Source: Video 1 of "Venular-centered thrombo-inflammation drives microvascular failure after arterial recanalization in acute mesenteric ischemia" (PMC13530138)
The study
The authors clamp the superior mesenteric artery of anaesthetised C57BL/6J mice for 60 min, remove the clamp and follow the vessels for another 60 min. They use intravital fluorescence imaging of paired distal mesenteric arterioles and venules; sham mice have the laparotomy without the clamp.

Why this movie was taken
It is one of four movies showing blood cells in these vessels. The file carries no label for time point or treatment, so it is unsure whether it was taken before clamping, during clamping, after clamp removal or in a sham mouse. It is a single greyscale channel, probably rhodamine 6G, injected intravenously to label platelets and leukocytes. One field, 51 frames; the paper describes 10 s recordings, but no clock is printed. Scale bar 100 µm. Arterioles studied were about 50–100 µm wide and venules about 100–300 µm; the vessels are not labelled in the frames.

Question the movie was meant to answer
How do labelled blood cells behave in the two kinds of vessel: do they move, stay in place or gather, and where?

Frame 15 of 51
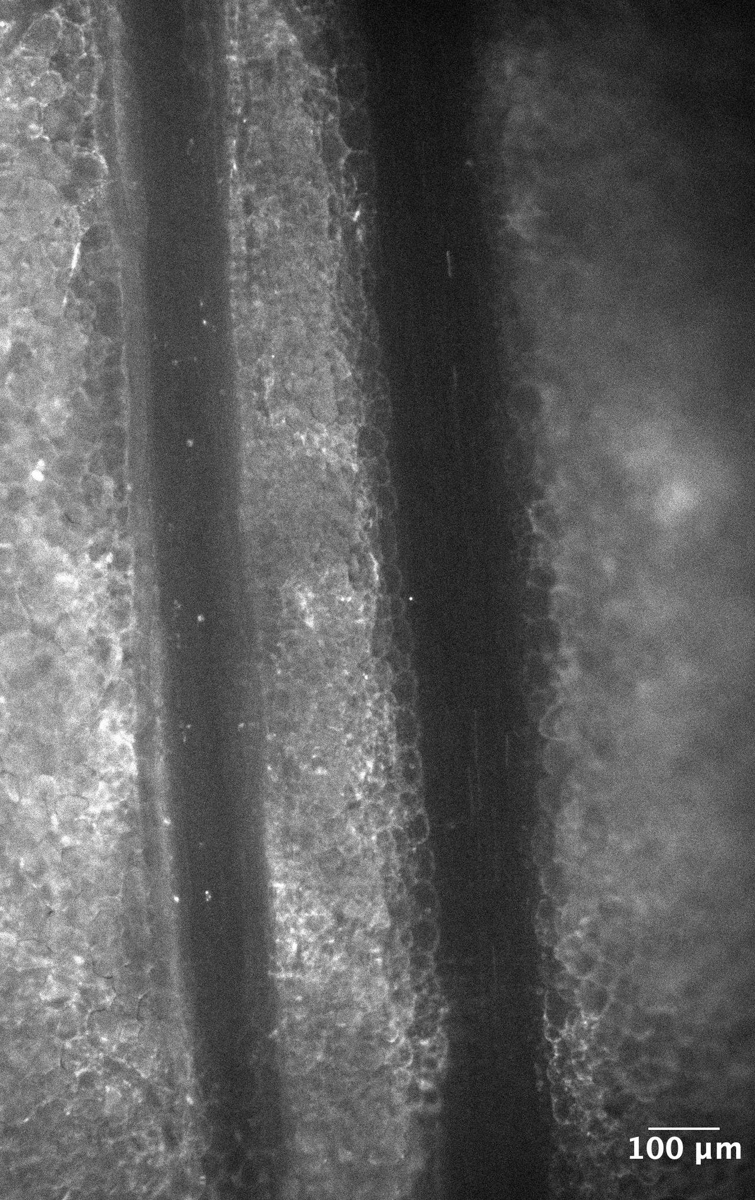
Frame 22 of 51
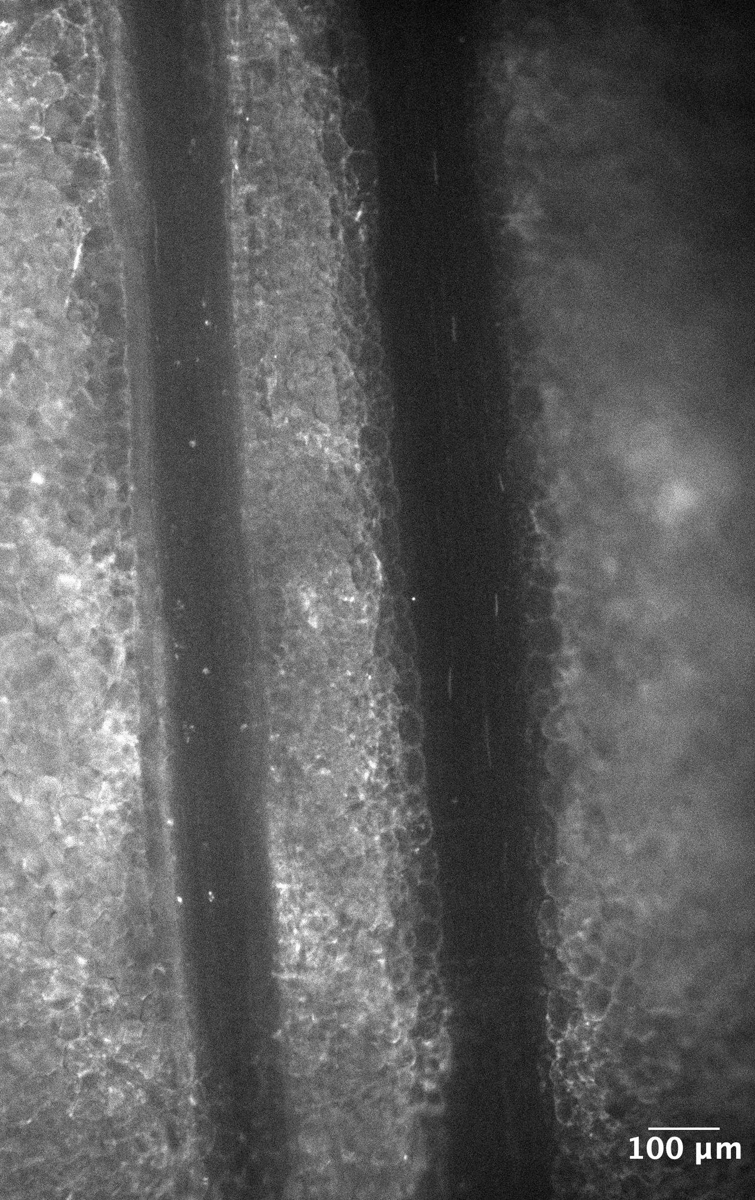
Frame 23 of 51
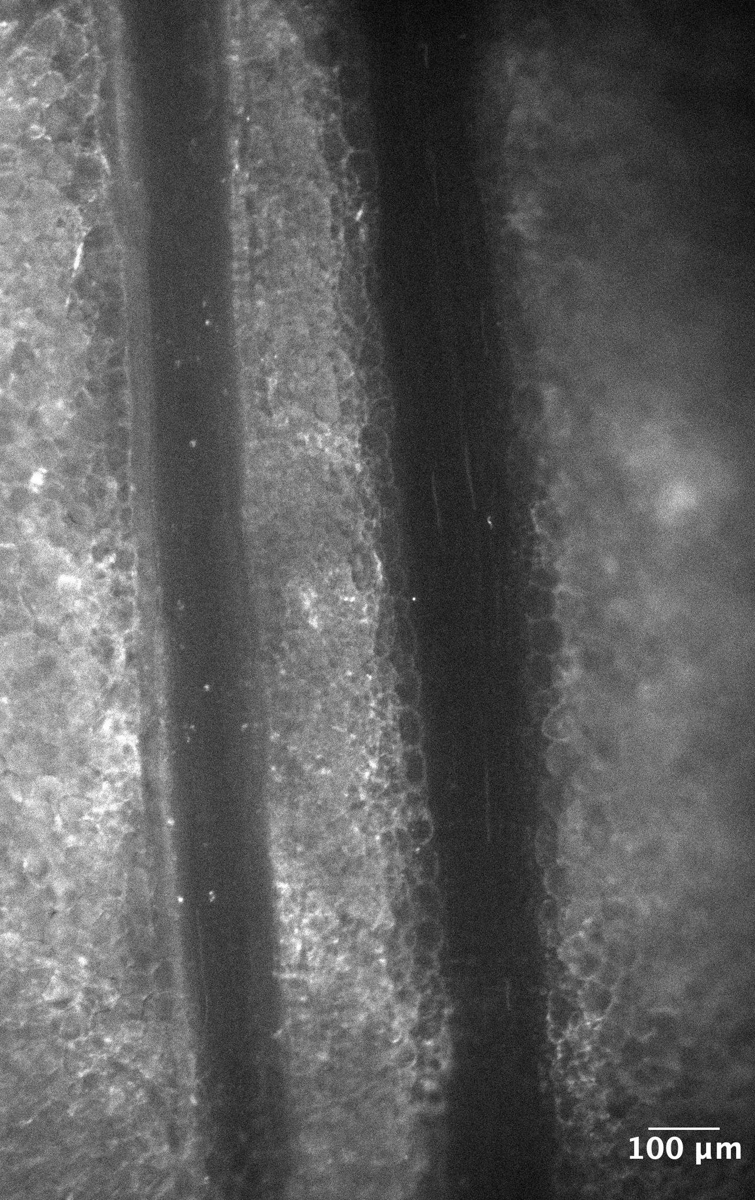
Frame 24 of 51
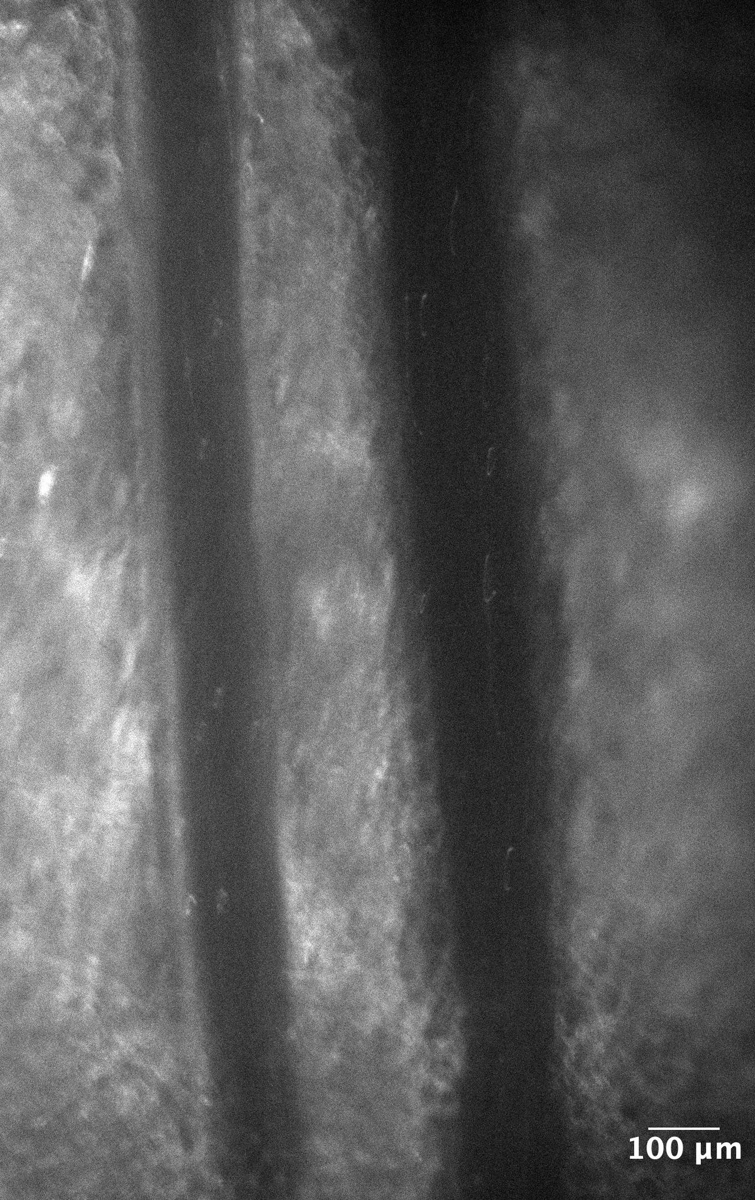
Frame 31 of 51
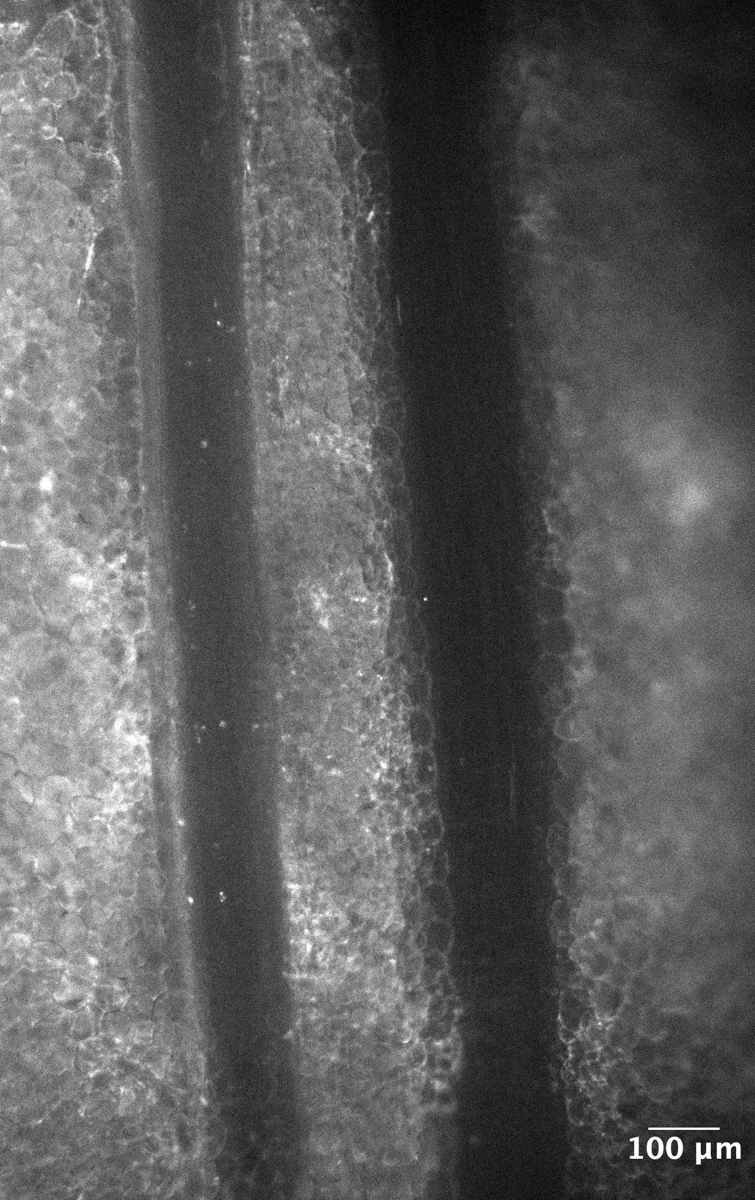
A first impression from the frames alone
A cell or small platelet cluster rolls in stops and starts along an arteriole. Seen: one compact spot creeps against venular flow for well over 100 µm, pausing and hopping, while older neighbours hold still. Faint long streaks in the same lumen suggest that blood passes much faster. Known: sustained rolling is typical of venules, and arteriolar shear usually prevents it unless endothelium or platelets are activated. Inference: a locally adhesive arteriolar wall (P-selectin or von Willebrand factor), or low arteriolar shear. Rhodamine excitation light could itself activate the wall.

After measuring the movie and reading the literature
Blood cells roll haltingly along a gut arteriole
In one clip, captioned by the authors as a control mouse, a few blood cells creep jerkily along the wall of a small gut artery while others rush past, a low-level event of a kind the authors already count.

What cannot be tested comes first. One dye and about 10 s cannot show whether the cell is a leukocyte or platelet, what it sticks to, how strong the shear is, or whether light made the wall sticky.

What is seen is solid. One compact spot appears between frames 12 and 13, moves 187 um downstream and is gone at frame 36. After alignment its steps range from 3 to 34 um, while 5 of 5 static neighbours stay within 2 um per step. With the paper's 10 s clip length the mean is 43 um/s. It slows to 15-20 um/s in 5 of 22 steps but never fully stops, so 'stops and starts' is slightly too strong. A jolt blurs frames 24-26; the two largest hops precede it.

The vessel is very likely the arteriole: about 105 um wide, beside one twice as wide with tracks running the opposite way. Other objects leave 21 streaks up to 170 um long per exposure, against 1 in the inverted control, so flow reaches at least 850 um/s. This is only a lower bound. The free-rolling limit it implies is at least 55 um/s: the spot's mean lies just below it and 5 of 22 steps lie above it. Speed alone therefore does not prove adhesion; the slow phases and abrupt capture and release favour it.

Six slow tracks run downstream in this vessel and none upstream. Similar tracks occur in 2 of 3 other movies: the other sham clip, and the ischaemia clip, where four segments are probably two objects. The reperfusion clip has none, although planted bright spots were recovered 8 of 8; faint ones were not recoverable there. That fits the authors' statement that arteriolar rolling resolves during reperfusion.

The captions make Video 1 a sham mouse in the ischaemic phase, but only file order joins this file to that caption. The paper reports arteriolar rolling and adhesion. Its own Fig. 4A source table has non-zero arteriolar counts in 4 of 8 sham mice at 20 min, 3 of 8 at 40 min and 3 of 9 at 60 min, although the text calls sham vessels unaltered. The velocity table has no sham or absolute values.

Best reading: low-level, transient leukocyte rolling in an exteriorised mesentery, about 75%, with platelets the main rival. Hopping is known: neutrophils jump when tethers break in flow chambers. Sham pial arterioles showed no interactions, so bed or preparation may matter. What is left as new is one cell's speed trace.

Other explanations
1) Platelet or small platelet cluster (about 15%): rhodamine 6G labels both, and a smaller companion of 4-5 um creeps at 17 um/s. The main spot is larger and brighter; this is suggestive, not decisive. 2) Free cell in the slow near-wall layer (about 8%): for a 7 um cell in a 105 um tube with mean flow at least about 425 um/s (half the longest-streak speed), the textbook limit is at least about 55 um/s. The mean of 43 um/s is just under it and 5 of 22 steps are above it. Against: 15-20 um/s slow phases and abrupt capture and release. 3) Wrong vessel (<5%): opposite directions and half the width of its neighbour. 4) Drift or focus (<1%): static controls stay under 2 um per step. 5) Light, dye or surgery making the wall sticky is a possible cause of rolling, not an alternative; no dose series exists.

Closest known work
Nearest: PMC13530138 (source, opened in part): same vessels and dye, states arteriolar rolling and counts arteriolar leukocytes, including in sham. Left as new: only the speed and hopping trace of one cell. PMC3610295 (opened at passages): in mouse pial vessels sham animals had venular rolling but no arteriolar interactions; a contrast, in another bed. PMC4928115 (opened at passages): rolling neutrophils jump when tethers break, in a flow chamber; same kind of motion, not in an arteriole. PMC7432940 (opened at passages): leukocyte rolling in mouse intestinal ischaemia-reperfusion; passages seen do not mention arterioles. PMC3414823 (searched for 'arteriol'): its reference list names Nabah 2005 on L-NAME-induced arteriolar leukocyte adhesion, title only. PMC4208634 (abstract only): simulated leukocytes rarely reach the wall at arteriole shear, consistent with sparse events.

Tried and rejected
Drift and jolt as cause: rejected by static spots. A lone odd cell: rejected, 6 slow tracks. Chance linking: 0 reverse tracks in main, Video 2 and Video 3 and in Video 4. Video 4 as an unusable movie: rejected for bright rollers by planted spots (a first attempt, a check, gave no output). One cell released at f40 and recaptured at f42 about 800 px downstream: identity cannot be shown, not used. Ten title/abstract searches found no paper with arteriolar rolling speeds in sham mesentery; weak evidence of absence.

